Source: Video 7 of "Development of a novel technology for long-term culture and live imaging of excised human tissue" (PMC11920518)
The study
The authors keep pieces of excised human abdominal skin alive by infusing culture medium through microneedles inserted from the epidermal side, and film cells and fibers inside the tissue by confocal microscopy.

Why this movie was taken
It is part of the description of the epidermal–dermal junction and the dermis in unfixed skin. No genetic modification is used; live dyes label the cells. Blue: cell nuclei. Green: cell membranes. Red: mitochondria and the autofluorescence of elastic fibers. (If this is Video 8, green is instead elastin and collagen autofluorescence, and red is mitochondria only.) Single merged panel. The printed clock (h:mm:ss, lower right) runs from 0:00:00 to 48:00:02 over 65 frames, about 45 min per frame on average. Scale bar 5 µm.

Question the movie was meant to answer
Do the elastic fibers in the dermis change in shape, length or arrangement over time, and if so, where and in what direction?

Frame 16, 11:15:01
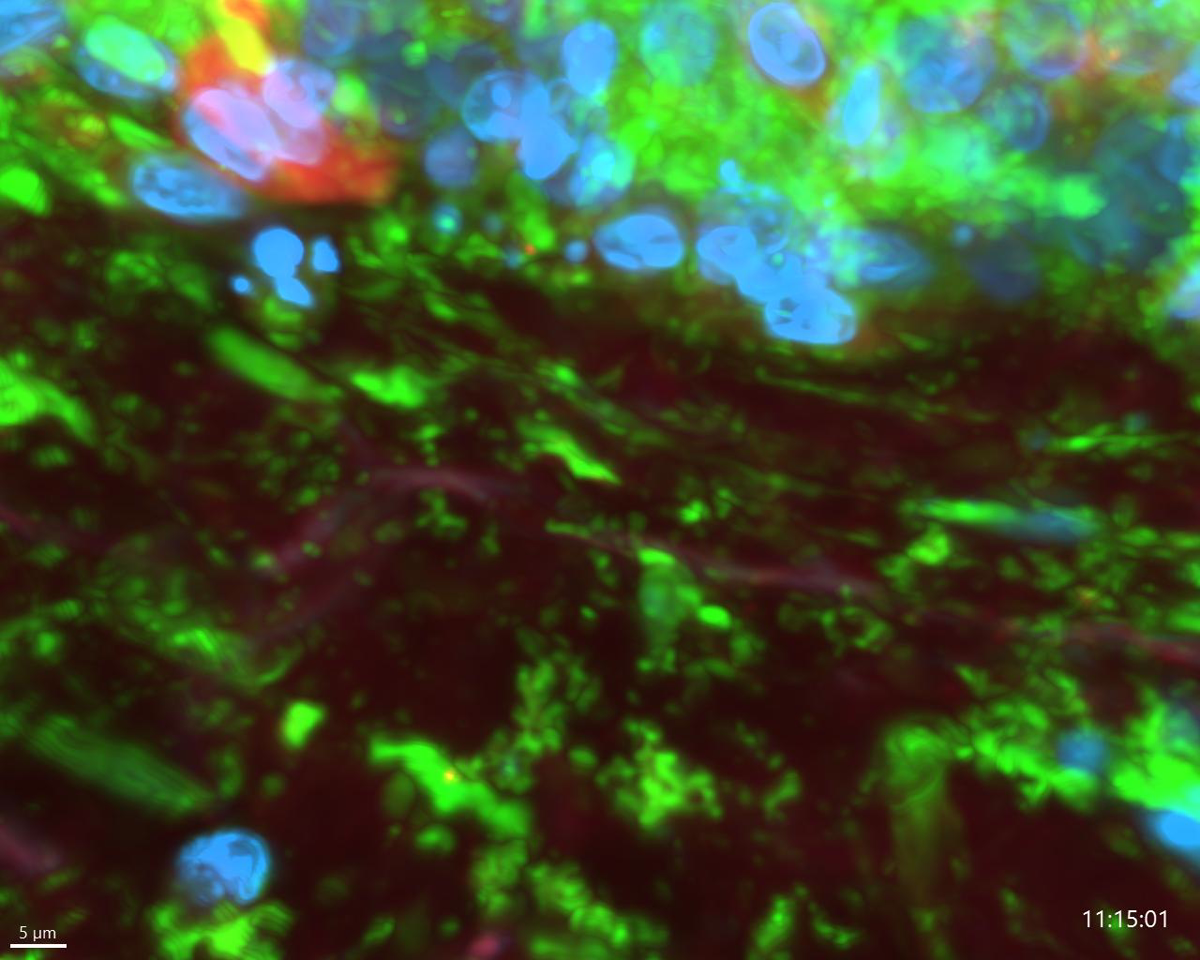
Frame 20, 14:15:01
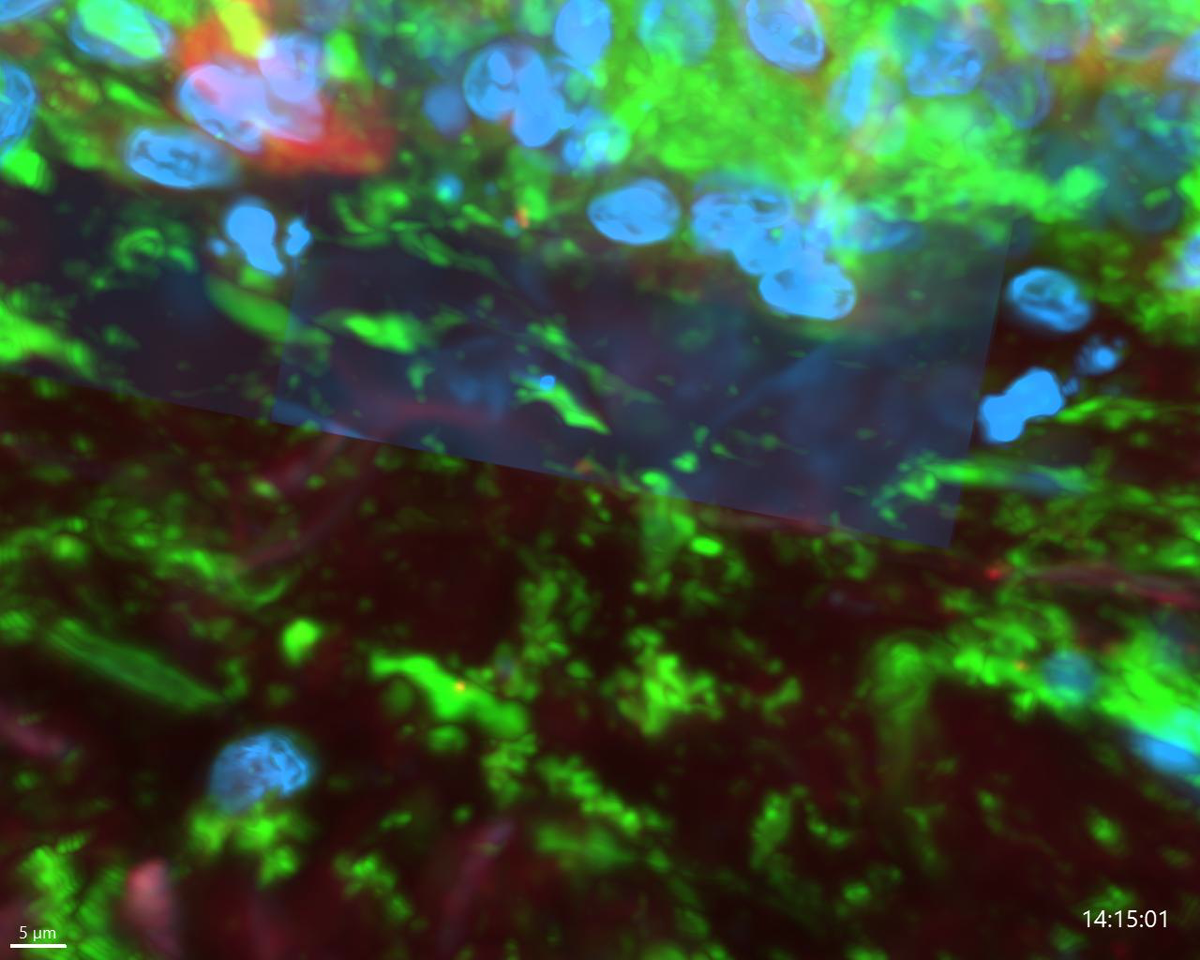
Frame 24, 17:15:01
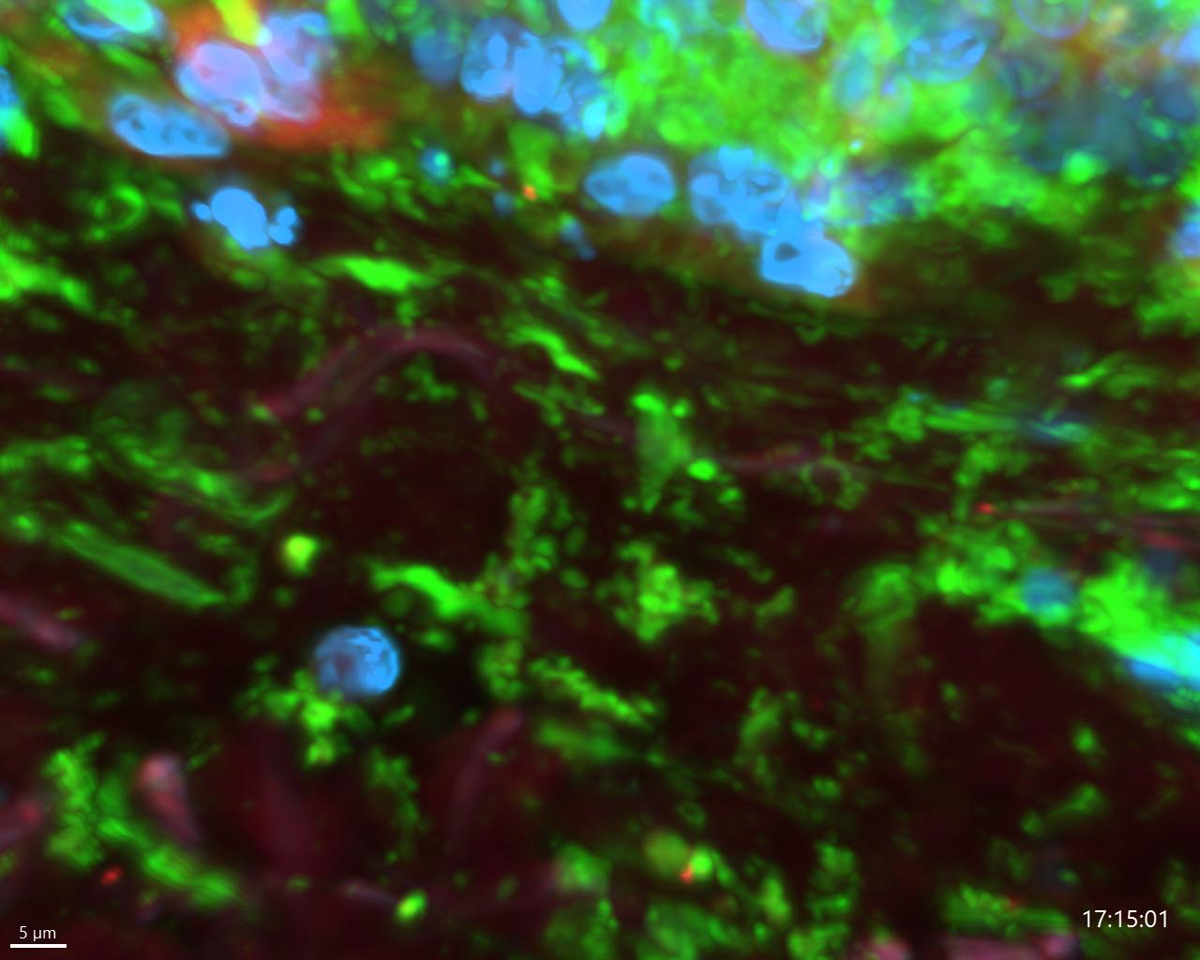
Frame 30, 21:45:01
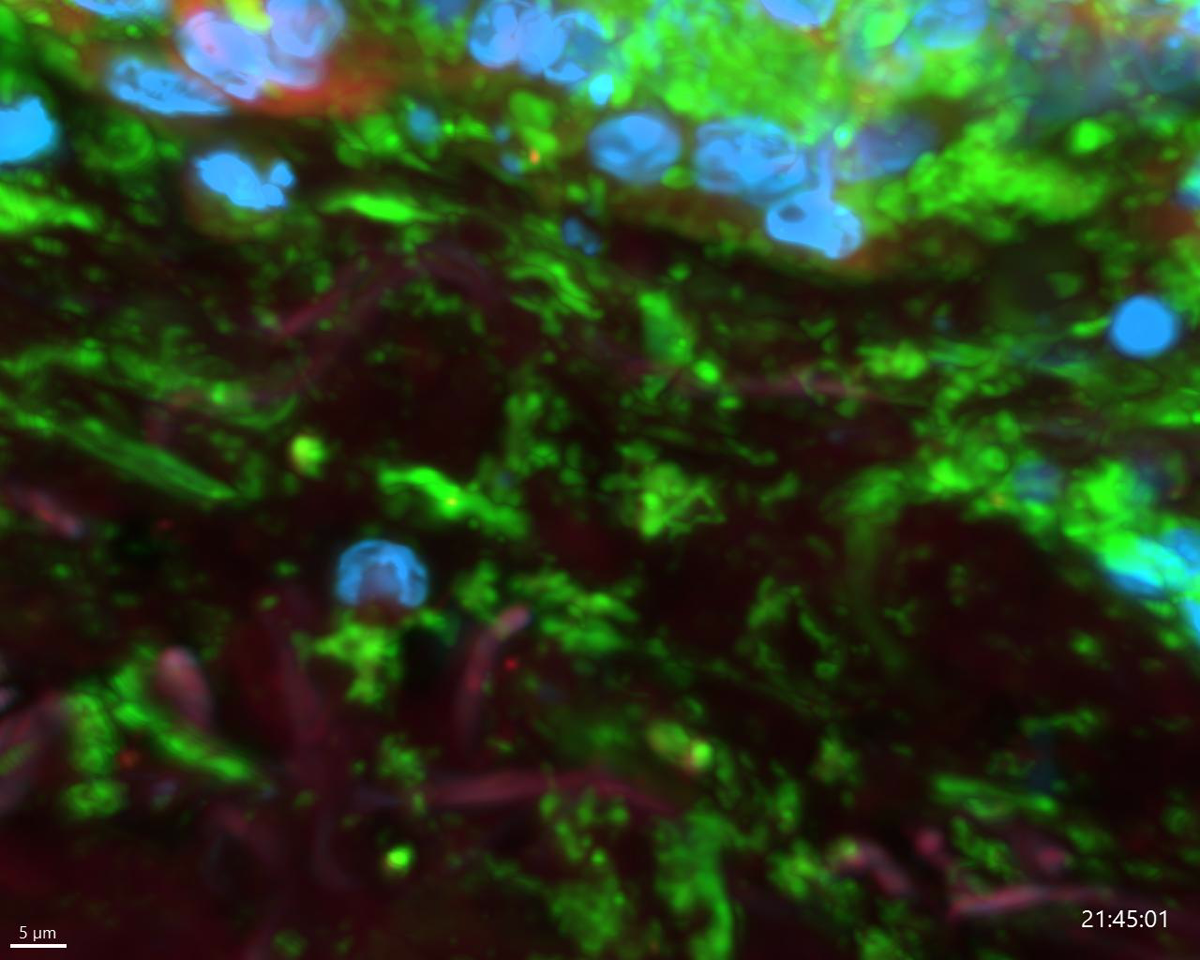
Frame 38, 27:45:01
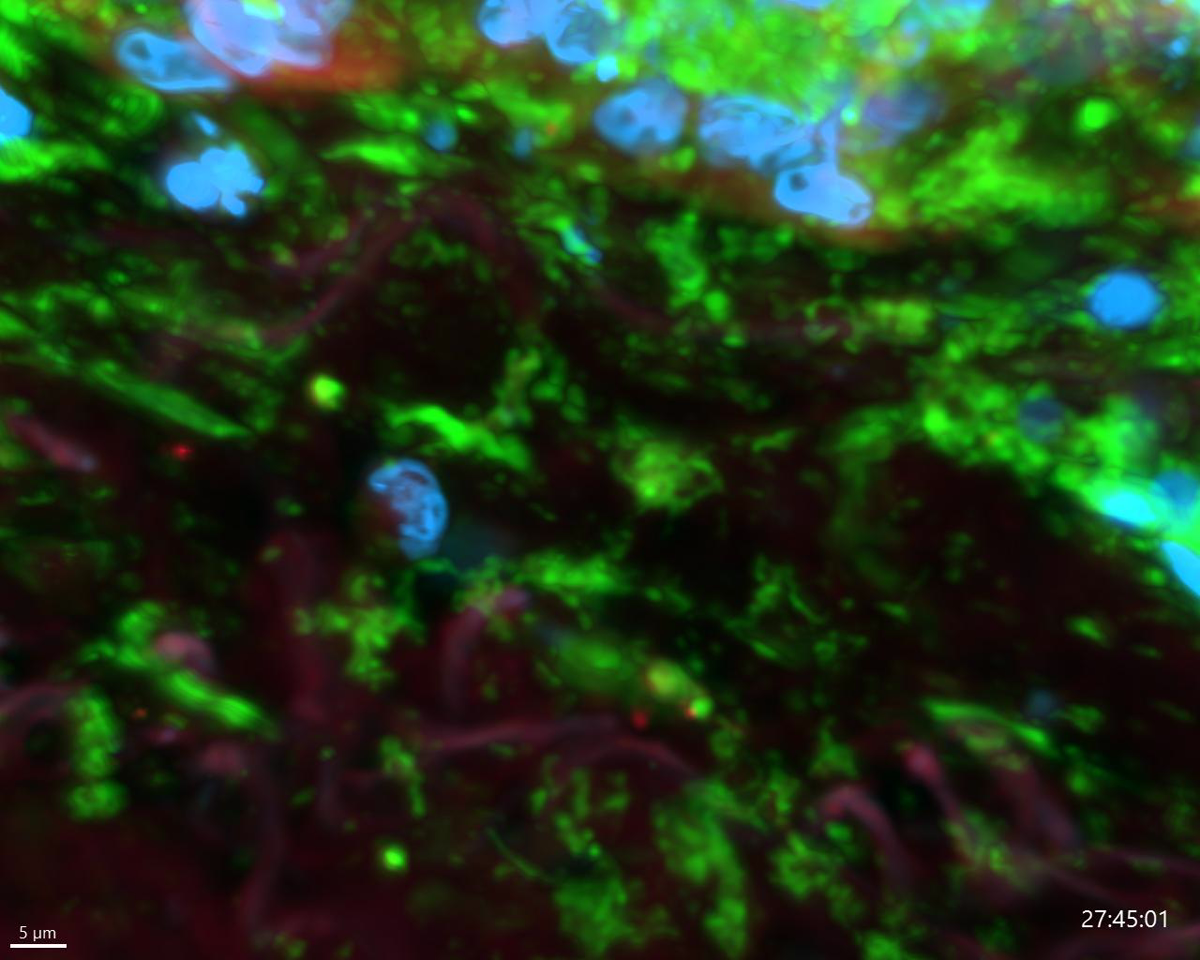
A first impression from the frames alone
A nucleus breaks into dense pieces, regroups, and keeps reshaping and creeping for about 37 h. Seen: the textured, shape-changing nucleus becomes separate dense balls between 9:00 and 11:15. The pieces then regroup into a lobed mass, part and rejoin repeatedly, and shift sideways against nearby matrix until 48:00. Known: apoptotic fragments usually round up and are cleared or degraded within hours, and a mature granulocyte is normally already segmented rather than passing from a single textured nucleus to lobes in about 90 min. Inference: neither simple apoptosis nor an ordinary neutrophil fits well. Options are a granulocyte unfolding and refolding its lobes in three dimensions, an apoptotic body carried inside a motile phagocyte, or a cell whose nucleus was deformed by confinement. Fragmentation follows the restart of dermal compaction near 7:30 in the same narrowing zone, so mechanical squeezing is a possible but unproven trigger.

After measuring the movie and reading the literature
A skin cell's nucleus shatters and stays uncleared
In one cell of a living piece of human skin, a restless, shape-changing nucleus collapsed into dense balls within about 90 minutes, probably by cell death, and the pieces stayed together, slowly shifting, for the remaining 37 hours of the film.

What is missing comes first: no death dye, z-stack or lineage marker exists here, so death type, cell type and cause cannot be tested. The observation itself is real. In one cell just under the epidermis, a textured nucleus changes shape for about seven hours. At 9:45 it rounds up with a bright rim and holes; at 10:30 it is at least four pieces; at 11:15 the pieces are smooth dense balls. Internal blue spread falls from 22-28 to about 4 and the saturated fraction rises to 0.91, while the neighbouring keratinocyte nucleus is unchanged. A green granule at its edge persists through the change, supporting one cell rather than an exchange in the plane. The balls are still there at 48:00.

I read this as apoptosis-like death with a corpse left uncleared, at about 75%. The nuclear sequence is the classical one (PMC8508646). The first reader thought persistence argues against apoptosis; in an explant, with unknown phagocyte function, it is a weak argument.

Several measurements qualify the story. The nucleus does not lose segmented area, although saturation inflates it. Before collapse the cell wobbles at 3.4 µm/h but travels only 1.9 µm net in 7.5 h; afterwards its steps are smaller, yet it moves 6-7 µm net over each of two later periods. So 'creeping' is confirmed, and active motion is not excluded; shear between epidermis and matrix could give the same result and was not tested. From 27:00 to 30:00 the pieces rearrange quickly, a rounded ball separates, and a faint green body lies alongside. Another cell moving the corpse, or a shift of optical section, would explain this equally well.

A second nucleus in the same movie condenses between 34:30 and 36:00: 2 of 2 tracked dermal nuclei collapse, but only 1 of 2 fragments. The second keeps its internal spread and area and had slowed about 5 h earlier, so it is a weaker case. In 1 of 5 other movies, MOESM2, a fragment cluster appears by eye; the other four cannot test it.

Squeezing as a trigger, and light or dye damage, are untested. Frame 20 is spliced.

The passages of the paper that I read do not report this event. Fig. 2, from Video 7, shows fibres; Fig. 1b shows TUNEL-positive dermal nuclei in fixed day-5 microneedle tissue. This is a new case of a known kind: one clearly resolved nuclear fragmentation and a long-lasting corpse, useful mainly as a caution about cell viability in these cultures.

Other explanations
1. Dead cell carried or pushed inside or beside a living cell after 27 h: about 30%, as an addition to the main explanation. For: burst in frames 36-41, a faint elongated green body alongside, continued net creep. Against: no phagocyte nucleus, no visible degradation by 48:00. A z shift exposing a hidden ball explains the burst equally well.
2. Two cells exchanged in the plane between 9:00 and 10:30: about 10%. For: other bodies appear in single frames (20, 29), no z data. Against: granule continuity, intermediate frame 14.
3. Living granulocyte refolding its lobes: about 7%. For: lobes part and rejoin, net creep continues, no area loss. Against: unequal detached balls, chromatin texture lost for 37 h.
4. Necrosis, NETosis or mitosis: about 5%; no DNA cloud, no two daughters seen.
Causes, all untested: mechanical squeezing (compaction was not measured separately from drift), light or dye toxicity (no unilluminated control), explant stress.

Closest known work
Nearest opened: PMC8508646 (review, passages read): condensation, envelope blebbing and fragmentation as classical apoptosis, with corpses cleared by phagocytes or neighbours. Same nuclear sequence. Remaining as new: only the long live record of one uncleared, slowly shifting fragmented nucleus in human dermis.
PMC4490561 (passages read): apoptotic human monocytes in culture keep Hoechst-stained DNA in the main body; imaging mostly 4 h. Same containment of DNA; differs in setting and duration.
PMC11920518 (source, passages read): fixed TUNEL-positive dermal nuclei.
Not opened, search abstract only: PMC7612538 (fly macrophage clearance), PMC11390485 (hair follicle stem cell clearance).

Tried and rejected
Exposure or bleaching change as cause of densification: rejected by the neighbour nucleus. Integrated DNA: not possible, blue clipped. Whole-field drift: handled by local matrix matching. First tracking of the second nucleus failed from a wrong seed, redone; its positions before about frame 23 belong to other nuclei and are unused. Bodies in frames 20 and 29 not counted as events. My first draft said that both cells lost their locomotion on dying; withdrawn, because net displacement of the first is larger afterwards and the second had slowed about 5 h before collapse. Not run: compaction as trigger; epidermis-referenced motion of the dead cell.

